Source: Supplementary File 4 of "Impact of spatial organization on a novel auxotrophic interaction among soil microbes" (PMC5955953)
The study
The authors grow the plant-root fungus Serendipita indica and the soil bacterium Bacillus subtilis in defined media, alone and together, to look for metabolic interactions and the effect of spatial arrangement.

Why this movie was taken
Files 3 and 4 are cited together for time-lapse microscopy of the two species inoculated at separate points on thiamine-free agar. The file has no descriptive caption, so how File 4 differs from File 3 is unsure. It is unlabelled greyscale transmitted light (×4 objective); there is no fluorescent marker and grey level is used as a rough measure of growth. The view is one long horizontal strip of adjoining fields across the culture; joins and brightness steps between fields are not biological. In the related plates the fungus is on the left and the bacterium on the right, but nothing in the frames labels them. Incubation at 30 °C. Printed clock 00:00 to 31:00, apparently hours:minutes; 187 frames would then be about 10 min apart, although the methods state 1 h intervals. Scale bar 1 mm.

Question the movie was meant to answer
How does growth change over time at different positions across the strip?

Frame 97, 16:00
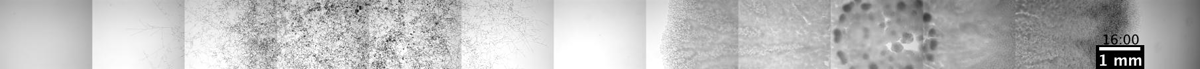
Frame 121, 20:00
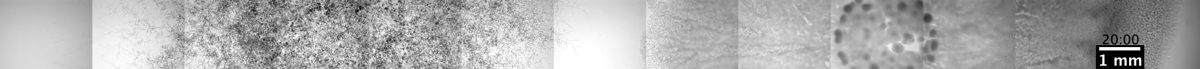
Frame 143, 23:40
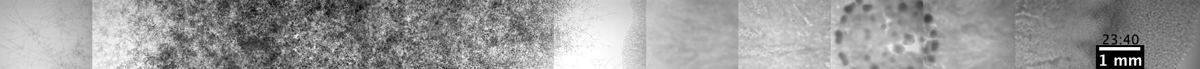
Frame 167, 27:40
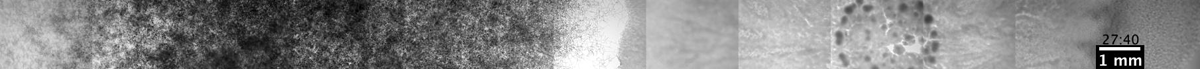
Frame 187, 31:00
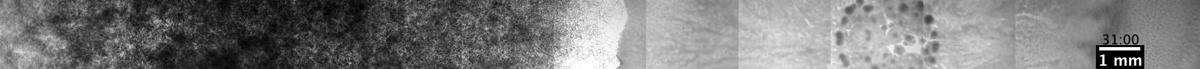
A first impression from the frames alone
The dense mesh and the bacterial sheet both stop, leaving a sparsely crossed strip. Seen: from about 23:00 the dense edge of the mesh facing the bacterium moves little, although fine hyphae already cross the gap and touch the front. The bacterial front also nearly stops by about 26:00. Over the same hours the far side of the mesh fills millimetres of newly explored agar. The fungus therefore extends tips into the strip but does not branch there as it does elsewhere. Inference: local depletion or a bacterial product such as a lipopeptide may suppress branching more than tip extension, which a simple edge measurement would miss. The gap field is very bright and may hide faint hyphae.

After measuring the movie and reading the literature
Vitamin-fed fungus thickens less on its bacterium-facing side
In the single strip with thiamine in the agar, the half of the fungal colony facing the bacterium ended paler than the other half, thickening two to three times more slowly in the last hours, whereas in the single strip without thiamine the bacterium-facing half grew best; the strip between them was slowly filled by branching threads.

Three limits come first. There is one strip with thiamine and one without; no two-sided fungus-only strip exists with thiamine; and single tips cannot be counted at this resolution. Cause and mechanism are therefore untested.

The first reader saw a fungal mesh and a bacterial sheet both halting, with a strip between them crossed by unbranched hyphae. Half of this survives.

The bacterial front does nearly stop, from about 0.11 to 0.02 mm/h, but it slows from about 9 h, and similarly in File 3, so the fungus need not be the reason. The fungus is one-sided: between 23 and 31 h the OD 0.3 contour moves 0.74 mm towards the bacterium and 3.4 mm away. At 31 h the near side is paler in 7 of 7 matched bands.

The mesh edge does not stop. The 20% cover edge advances to about 0.26 mm from the front, and a field seam makes it look fixed. Hyphae in the gap carry branches and form a mesh. Early filling, 5% to 20% cover, is as fast over much of the gap as on the far side. In about the last 0.8 mm, however, cover never reaches 30%. Tips slow too. Selective loss of branching is not supported, though not excluded beside the front.

The larger difference is darkening across the whole facing half. Outside the spore edge the near side starts level or ahead, then falls behind from about 21-22 h; the inner band lags already at 15-16 h. The far/near rate ratio is 1.2-1.7 at 22 h and 2.1-3.3 at 27-30 h. Cover is nearly equal within 2.6 mm, so this is density, not area.

The supplement says File 4 contains thiamine and File 3 does not, unlike the brief. In File 3 the near side is favoured in 5 of 5 bands, as plotted in Fig. 4b. The text cites both files for faster growth near the bacterium; the late hours of File 4 show the opposite, and I found no mention of it.

The likeliest reading is that, once the vitamin is supplied, the bacterium mainly competes for medium on the shared side. An inhibitor remains possible, since B. subtilis is negative to S. indica on plates, although supernatant with thiamine raised fungal weight in liquid. An uneven plate is not excluded.

One-sided inhibition facing Bacillus is ordinary. Only the change of sign between the two strips is worth following up, by repeating File 4 with a fungus-only strip and extra nutrients in the gap.

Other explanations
1. Diffusible or late B. subtilis inhibitor (lipopeptide, pH, oxygen). For: one-sided, graded, and B. subtilis strains are negative to S. indica on plates (PMC6930893). Against: at 0.9-2.6 mm early near-side growth is ahead, supernatant promotes growth in liquid, and the paper reports high oxygen away from the bacterium (thiamine-free plates). No hyphal damage is resolvable either way. About 0.25.
2. Plate or strip asymmetry unrelated to the bacterium (agar depth, lighting, off-diameter strip). For: n=1, no two-sided monoculture. Against: opposite sign in File 3. Dark spore pixels lean slightly to the near side (median x=359, range 242-445), which would not predict a near deficit. About 0.15.
3. Branching selectively suppressed relative to tip extension (first reader). For: cover stays below 30% in about the last 0.8 mm. Against: branches are visible, early filling is normal at x=560-590, tips slow too, and the larger deficit is in already branched mesh. Tips cannot be counted at about 22 µm per pixel, so it is not excluded beside the front. About 0.1.
4. Brightness or seam artefact alone. It explains the apparently fixed edge and hides some hyphae (32% of gap pixels clipped in frame 1), but not the deficit in unsaturated fields at x=375-550.

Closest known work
Nearest, opened: PMC6930893. B. subtilis strains are inhibitory or negative to S. indica on PDA plates. Same sign; differs in rich medium, end-point colony area and no thiamine contrast. Left as new: only the time course and the change of sign between one strip without and one with thiamine.
PMC5955953 (source, opened): near-side benefit without thiamine; reversal not described.
PMC7038203 (opened): non-isodiametric P. indica colonies facing bacteria; Streptomyces inhibits the facing side while hyphal density rises. Same kind of one-sided effect, different bacterium, opposite density change.
PMC7574024 (opened): A. nidulans and B. subtilis exchanging thiamine as mutualists; no gap or reversal in the passages read.
PMC11440039 (opened): same pair, ammonia sharing on nitrate in thiamine-containing medium; benefit, no near/far asymmetry in the passages read.
PMC6122000, PMC3964249 (abstracts only): B. subtilis or its fengycins inhibiting plant-pathogenic fungi.

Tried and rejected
Leading edge without seam interpolation stuck at seams; redone. The near 5% edge is capped by the search limit (x=612) from 27 h, so no later tip rate is given; the far edge leaves the frame, so its rate is a minimum. File 2 (fungus alone plus thiamine) as a filling baseline: its right field takes tens of hours to become dense, but start and timing differ, so no rate was transferred. Left against right bacterial fronts: the right trace is stopped by the clock label or frame end, and File 3's left trace jumps after 25 h, probably fungal darkening, so I cannot say whether the front slows only towards the fungus. Drift about 0-2 px. Focus jumps in bacterial fields do not affect the fungal fields. Tip and branch counts: not resolvable.

